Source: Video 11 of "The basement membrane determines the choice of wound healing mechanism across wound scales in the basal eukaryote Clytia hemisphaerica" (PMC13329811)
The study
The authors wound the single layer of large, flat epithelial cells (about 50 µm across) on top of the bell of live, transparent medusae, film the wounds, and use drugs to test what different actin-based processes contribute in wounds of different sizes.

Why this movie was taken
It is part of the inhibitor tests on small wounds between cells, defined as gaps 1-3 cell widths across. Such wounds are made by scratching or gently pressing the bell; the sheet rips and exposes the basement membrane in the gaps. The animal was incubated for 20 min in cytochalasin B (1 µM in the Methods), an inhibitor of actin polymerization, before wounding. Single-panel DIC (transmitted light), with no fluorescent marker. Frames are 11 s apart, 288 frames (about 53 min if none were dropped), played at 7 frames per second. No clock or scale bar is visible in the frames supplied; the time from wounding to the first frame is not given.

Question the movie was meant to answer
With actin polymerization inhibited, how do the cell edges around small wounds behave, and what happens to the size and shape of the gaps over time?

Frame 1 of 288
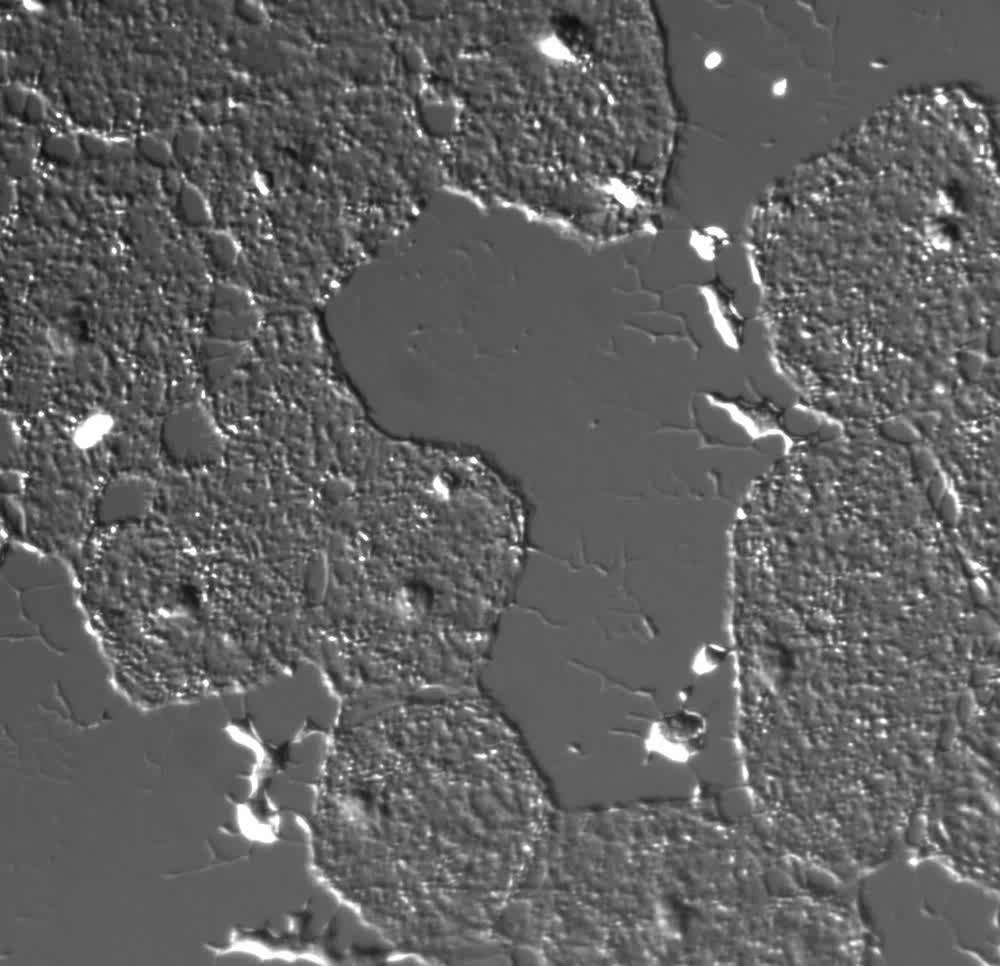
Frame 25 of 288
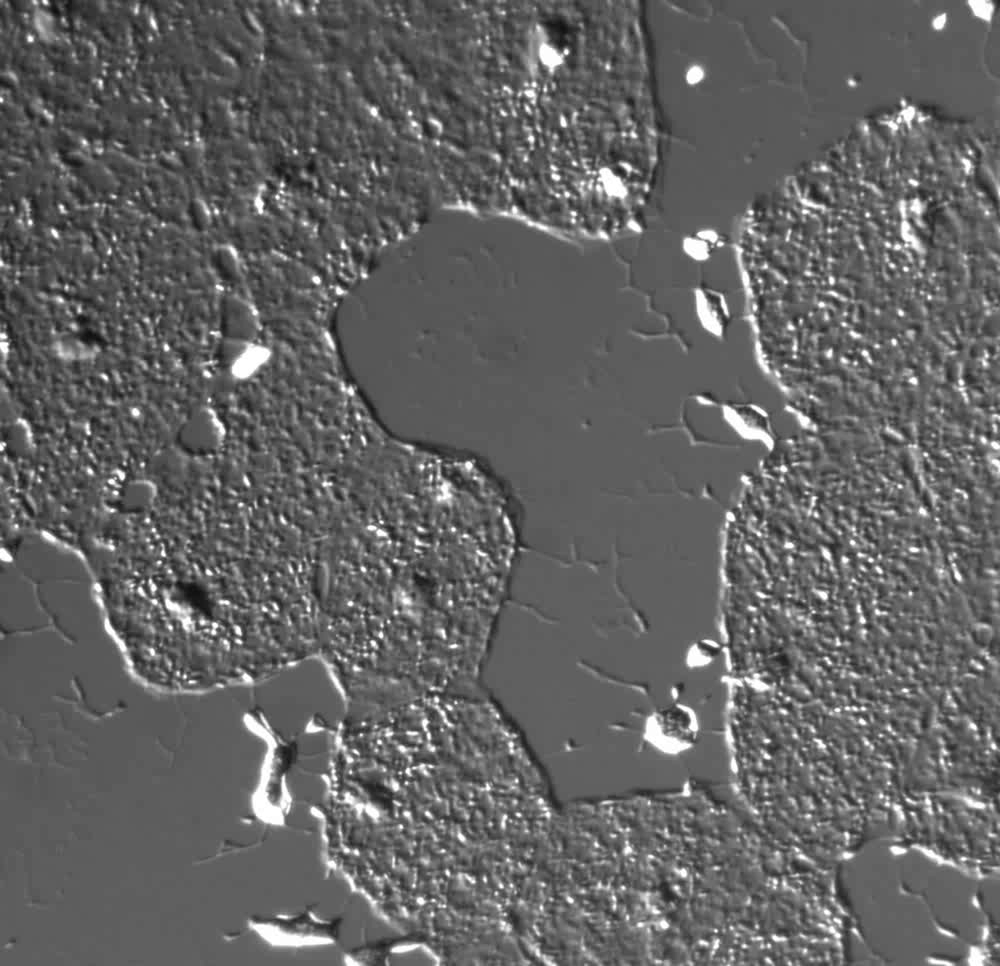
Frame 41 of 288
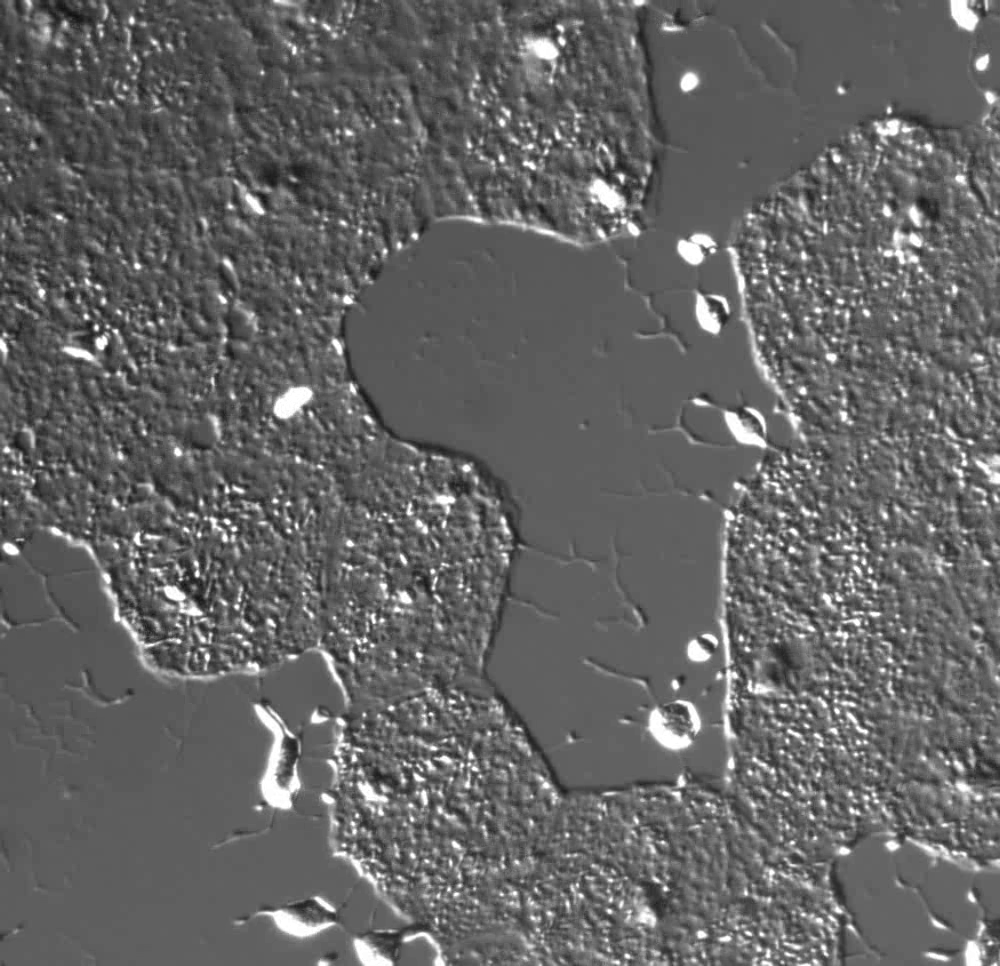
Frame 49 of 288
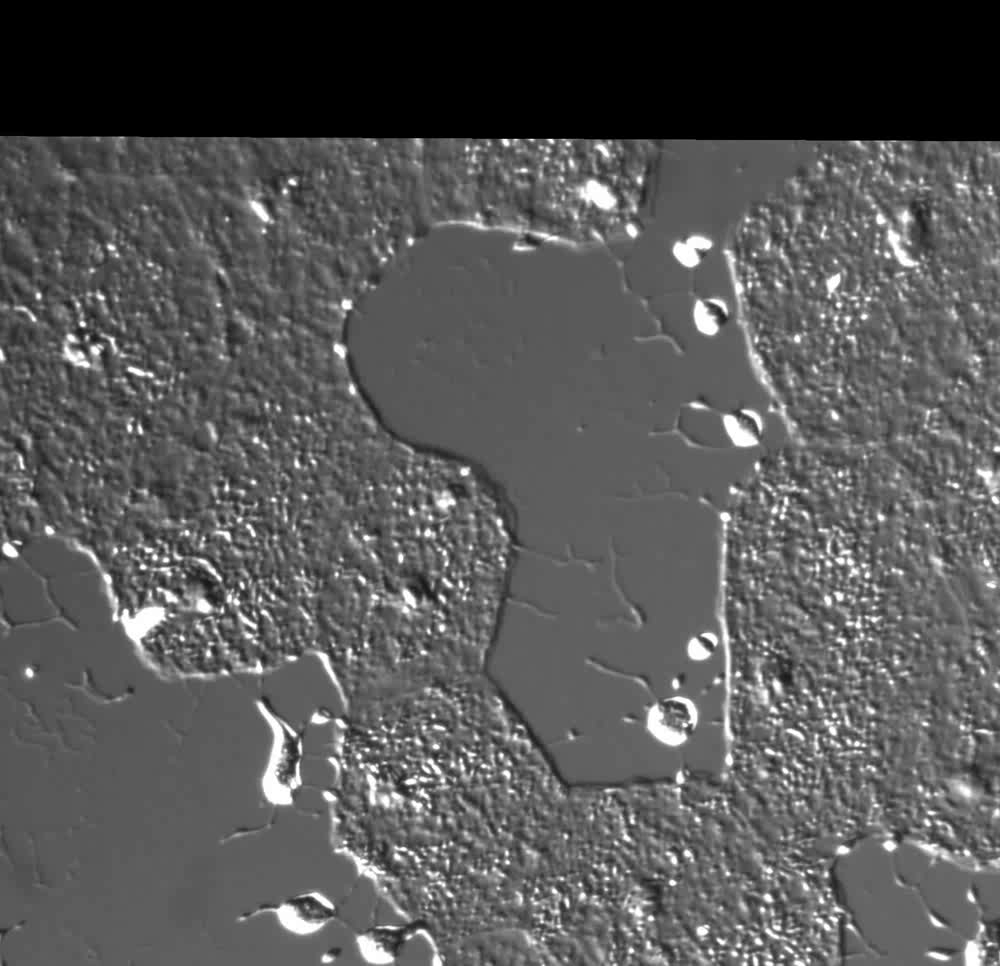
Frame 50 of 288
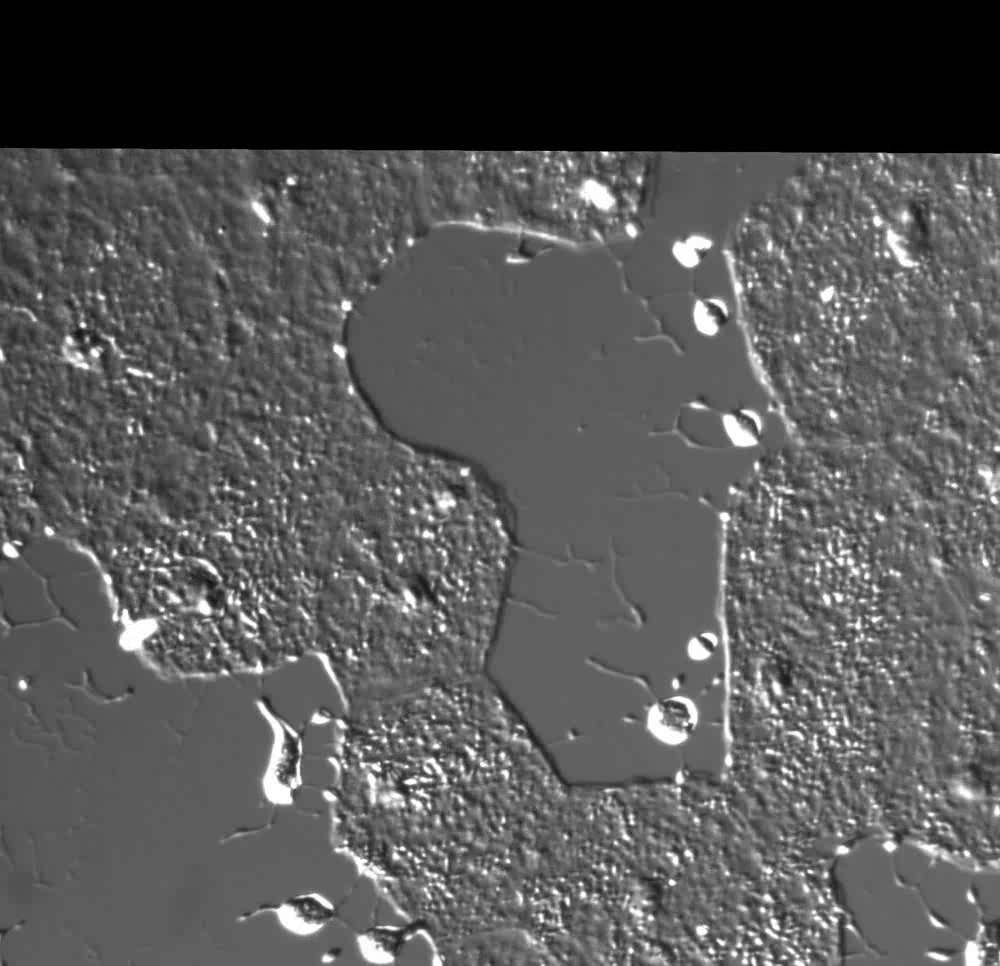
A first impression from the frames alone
The neck stays about as wide, perhaps slightly wider, while the gap beside it shrinks. Seen: the two facing cell corners at the neck do not approach each other in 53 min, and by eye their separation is equal or slightly larger at the end, although the gap and surrounding matrix compact. Hollow stretches of the gap rim move inward and a bulging stretch holds still. Inference: this is the curvature signature expected of rim tension, which advances concave edges and holds or retracts convex cell corners. Facing convex corners only a fraction of a cell apart would then fail to zip without protrusion, so gap topology and edge curvature could decide closure more than gap width.

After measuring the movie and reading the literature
Gap neck stays open while gap hollows close
In one drugged jellyfish wound that cannot send out crawling edges, hollow parts of the rim move in while bulging parts stall and a 20 micrometre neck stays open, but two neighbouring gaps do not clearly show the same rule and similar necks in a sister movie with another drug do close.

Clytia's surface cells normally close a gap by sending thin sheets over bare matrix and then tightening an actin cable. Cytochalasin B removes the sheets. The first reader noticed that a neck joining the central gap to the next opening stays open, and proposed that rim tension pulls hollow stretches in and holds bulges back.

Two results limit this from the start. The curvature rule is clear in only 1 of the 3 gaps in this movie: the lower-left rim shows none (rho -0.02) and the upper-right rim is weak (rho 0.39, p 0.29), both measured on partial rims with few matrix marks. And in the latrunculin movie, also without lamellipodia, 3 of 3 necks I looked at narrow strongly or close.

The observation itself holds, for one neck. It measures 85 px at the start, 80 at frame 107 and 82 at the end, with about 5 px error, roughly 20 µm. Marks on bare matrix show the ground shrinking to 0.78 of its area, mostly by frame 107. Relative to that ground the neck is unchanged or up to 9% wider, which is about the error.

In the central gap, hollow rim moved in by a median of 10 px while bulges moved back 5 px (frames 1-107), then by 18 against 4 px (frames 107-288), both with rho 0.68 after strain correction. With curvature from another frame rho drops to 0.39-0.55, and the last third alone is marginal. Up to frame 107 the gap shrinks to 0.80 where passive compaction predicts 0.83, so most early 'contraction' here is matrix recoil. True rim movement is clear afterwards (0.81 against 0.93).

Seen: curvature-sorted rim movement in one gap, and a neck that keeps its matrix width. Untested: the cause. A myosin cable, passive relaxation of a torn edge and an uneven pull that happens to match this gap's shape all remain possible; no myosin block or actin label exists for this movie, and no untreated matched neck was measured.

The larger claim, that shape rather than width decides closure, is not supported. One S10 neck of about 42 px (some 19 µm) falls to about 5 px by eye, far beyond a rough tissue stretch of 0.89.

The paper shows this gap in Fig 4G and reports area loss, rounding and failure to close, but not the neck, curvature or matrix strain. A reviewer raised concave and convex sides; the authors saw no consistent cable preference. The principle is published: with Arp2/3 blocked, MDCK gaps round up, flat edges stop and bulges retract (PMC4510701). What remains is one further, unreplicated case.

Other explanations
(1) Passive matrix compaction only. FOR: accounts for nearly all area loss to f107 and the absolute neck trend; the two other gaps show no clear curvature rule. AGAINST: central-gap area loss after f107 (0.81 against 0.93) and its curvature-sorted motion. About 15% as sole cause; certain contributor. (2) Relaxation of a torn edge by passive line tension or elasticity, no myosin. Same signature; cannot be separated here. About 25%. (3) Uneven tissue or matrix pull that happens to line up with one gap's shape (one shape, few independent arcs: 8 bulge, 12 hollow). FOR: 1 of 3 gaps; largest advance is in the lower lobe, where landmark error is largest. About 25%. (4) Cell swelling (raised by a reviewer): would narrow the neck; it did not. Under 5%. (5) Debris propping the neck: a sphere is present but does not span it. About 10% as contributor. (6) Contour noise: curvature from other frames lowers rho to 0.39-0.55 but does not remove it; one-frame null is flat in the two side gaps. Rivals overlap, so these do not sum to 100.

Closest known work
Nearest: PMC4510701 (passages opened), Ravasio et al. 2015, MDCK gaps and fly notum wounds. Same: edge velocity depends on curvature; purse-string tension pulls the edge forward or back according to geometry; under the Arp2/3 inhibitor CK666 gaps smooth and round, flat parts do not advance and bulging parts retract. Different here: jellyfish, cytochalasin B, a natural matrix that shrinks, a neck between two bulges. Left as new: only the matrix-strain measurement and one further case. PMC12527913 (opened by keyword; abstract): crawling at convex, purse string at concave edges, with ER changes. PMC5735930 (opened by keyword), earlier Clytia paper: both mechanisms; cites the concave/convex rule from others. PMC4309897 (abstract only): actomyosin tension closes non-adherent gaps.

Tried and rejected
Automatic neck contour failed because debris and strands bridge it; corners were read by hand and debris masked. The first f107 mask leaked, repaired in a check. A single affine was poor (rms to 9.5 px), replaced by a smoothed thin-plate fit. Automatic neck width in S10 was not obtained (a check contours break up); S10 widths are by eye. Replication on the two other S11 gaps did not clearly succeed. Rejected: 'neck actively widens' (excess is about the error); 'facing bulges cannot zip without protrusion' (3 of 3 S10 necks).

